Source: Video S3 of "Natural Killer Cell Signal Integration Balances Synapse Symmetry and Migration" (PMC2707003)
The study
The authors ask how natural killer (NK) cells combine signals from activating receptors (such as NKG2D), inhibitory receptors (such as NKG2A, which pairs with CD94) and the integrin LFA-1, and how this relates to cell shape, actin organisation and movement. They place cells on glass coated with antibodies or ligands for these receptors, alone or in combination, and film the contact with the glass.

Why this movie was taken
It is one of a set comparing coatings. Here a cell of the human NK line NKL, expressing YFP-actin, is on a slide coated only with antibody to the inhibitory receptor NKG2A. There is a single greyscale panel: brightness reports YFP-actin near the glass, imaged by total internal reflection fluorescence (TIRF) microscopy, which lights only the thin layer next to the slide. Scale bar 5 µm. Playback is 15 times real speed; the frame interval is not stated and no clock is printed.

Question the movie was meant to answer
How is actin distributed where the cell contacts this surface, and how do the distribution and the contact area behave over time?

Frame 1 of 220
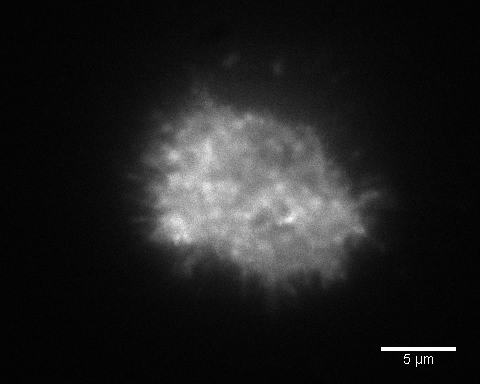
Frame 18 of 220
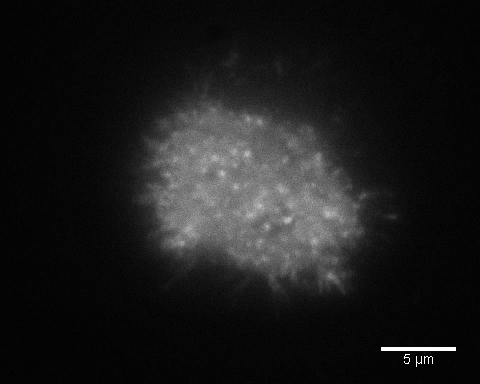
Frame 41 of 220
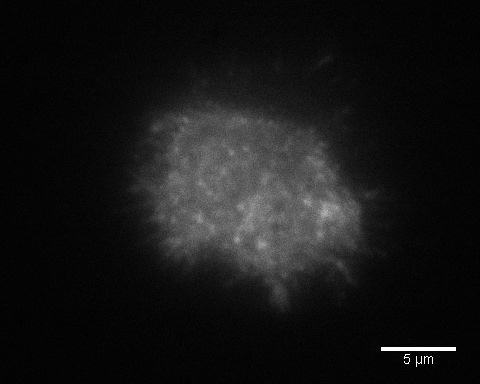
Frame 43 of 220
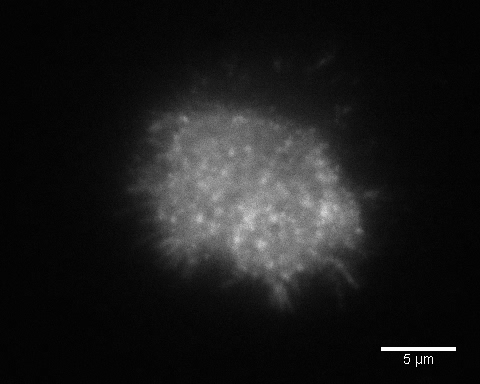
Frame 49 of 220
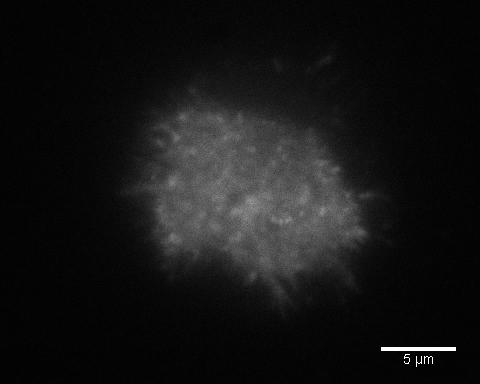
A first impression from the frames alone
The early actin-poor gap with a bright border and the later beaded chain appear to occupy the same spot. At frames 1-19 a small dark gap carries a bright comma of actin. At frames 26-32 a short streak lies at about the same place. At frame 44 a dark spot is visible there again, and by frame 49 a curved row of puncta borders it. The earlier notes treated the gaps as filled and the chain as new. One reading is a single structure about 1 µm across, with actin repeatedly assembling on its rim, such as a vesicle or invagination, a podosome-like core, or a cortical clearance. NK cells are known to secrete through actin-poor clearances at synapses, so a bordered gap under inhibitory-only contact deserves identification.

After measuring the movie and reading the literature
Actin flares twice beside one lasting dim spot
In one natural killer cell resting on an inhibitory antibody, bright actin formed, vanished and re-formed at the same spot beside a dim patch that lasted the whole movie, but similar repeats occur at many other places in this cell and in others, so the spot is not special.

The tests that would identify the structure cannot be run: there is no membrane, granule or Arp2/3 signal. The test of whether gap borders in general attract repeated actin assembly was run, and over the whole movie it came out against.

What is seen is one site in one cell. A natural killer cell lies on antibody to an inhibitory receptor, its underside mottled with actin. A bright comma of actin at frames 1-27 fades to background by frames 35-41, and a beaded chain then forms at frames 43-53. The chain's brightest end is within 0.2 µm of the comma, its other end about 1 µm away, with drift of about 0.1 µm or less. So the first reader was right that they share a place.

The anatomy differs from the description. The bright actin bridges two dim areas rather than rimming one hole. The lower area, about 0.9 µm wide and 20-25% dimmer than its surroundings, stays dim between the flares and is among the dimmest parts of the cell in 97% of 220 frames. The upper one is less steady. The bright structure changes shape, so only the dim area is shown to last.

Is the recurrence special? Sustained brightness in both periods is at the 99th percentile, but the site was chosen for looking striking. Fourteen per cent of random half-micrometre discs show two episodes in frames 1-55, and 66% over the whole movie. Bright peaks as a group recur no more than chance. In frames 1-55, 4 of 5 lasting gaps (two of them at this site) have repeated flares at an edge, against 40% of random discs; over 220 frames points near gaps repeat less often than points far away. On other coatings, 10 of 72 gap-windows in S4, 4 of 6 in S6 and 1 of 2 in S5 show repeats, mostly near the random rate.

The simplest account, inferred, is ordinary short-lived foci on an uneven cortex. The nearest paper opened, PMC5835143, describes such foci and clearances in living NK cells on activating antibodies, and warns that membrane topography can imitate clearances. PMC3172219 found a dense mesh with mean holes below 0.07 µm2 on NKG2A antibody in fixed cells, so a 0.9 µm dim area may well be lifted membrane. Nothing supports a vesicle, granule or podosome.

All figures of the source paper were opened; only Fig. 3A shows this condition, as a still and one line profile. What remains new is small: one lasting dim area with two flares at its edge, in one living cell. A membrane dye or IRM beside actin would decide what the dim area is.

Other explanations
1. Membrane lift or folded topography (about 0.25; may coexist with the first). For: PMC5835143 reports that uneven membrane at NK synapses gives artefactual F-actin-depleted areas; size, persistence and only 20-25% dimming fit. Against: no direct evidence; needs a membrane dye or IRM.
2. Vesicle, vacuole or invagination with actin on its rim (about 0.07). For: recurrence beside a stable ~0.9 µm dim area. Against: no closed ring, bright actin lies between two gaps, similar gaps are common.
3. Lytic-granule clearance (about 0.03). Against: granules average 0.25 µm and openings of that size are rare or absent on NKG2A antibody in fixed cells (PMC3172219). No granule marker here.
4. Podosome (about 0.02). Expected bright core with dim ring; seen, dim areas with a bright bridge.
5. Camera, glass or compression artefact (about 0.03). Against: flares are local and the gap centre wanders y 226-234. Glass-fixed debris is not excluded since the cell hardly moves. Refocusing at 28-30 blurs the site but did not create it.

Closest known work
PMC5835143 (opened in passages), the nearest: live TIRF-SIM/STED of NK92 cells on activating antibodies; foci appear, disappear, fuse and split, clearances (up to 3 µm2) open and close independently of granules, and topography can mimic clearance. Same: foci and clearances in a living NK cortex. Differs: activating surface; clearances evolve quickly.
PMC3172219 (opened in passages): same laboratory; NK cells on anti-NKG2A by SIM, dense mesh, mean hole <0.07 µm2. Same coating; fixed cells, no dynamics.
PMC3172191 and PMC4355629: abstracts only, in searches: NK degranulation through hypodense actin; WASP-dependent foci in T cells.
Left as new: only that in one live NKL cell on NKG2A antibody a ~0.9 µm dim area lasted 220 frames with two actin flares at its edge.

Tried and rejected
Single gap: two gaps flank a bright bridge. Gap filling between episodes: rejected for the lower gap. Fixed local texture: correlation with frames 1-27 is ordinary (16th percentile at 31-40, 67th at 41-54, 30-33rd at 81-150). General recurrence within 1 µm: at chance. Recurrence at gap rims as a rule: frames 1-55, 4/5 gaps v 40% random; full movie, 3/3 v 96% random, and points near gaps repeat less than points far away (0.100 v 0.180). Bright-pixel enrichment 0.4-1.2 µm from gaps with the site removed: 0.008 v 0.003, 0.018 v 0.006, 0.011 v 0.008, 0.008 v 0.003 by window; S4 0.007/0.002, then 0.002/0.002 and 0.001/0.000; reversed in S6, 0.018 v 0.030. Rhythmic site: later brightness is ordinary. In a check the S5 overlay was drawn wrongly and was ignored; only printed counts were used. Gap counts vary with settings (3-11 in this cell).

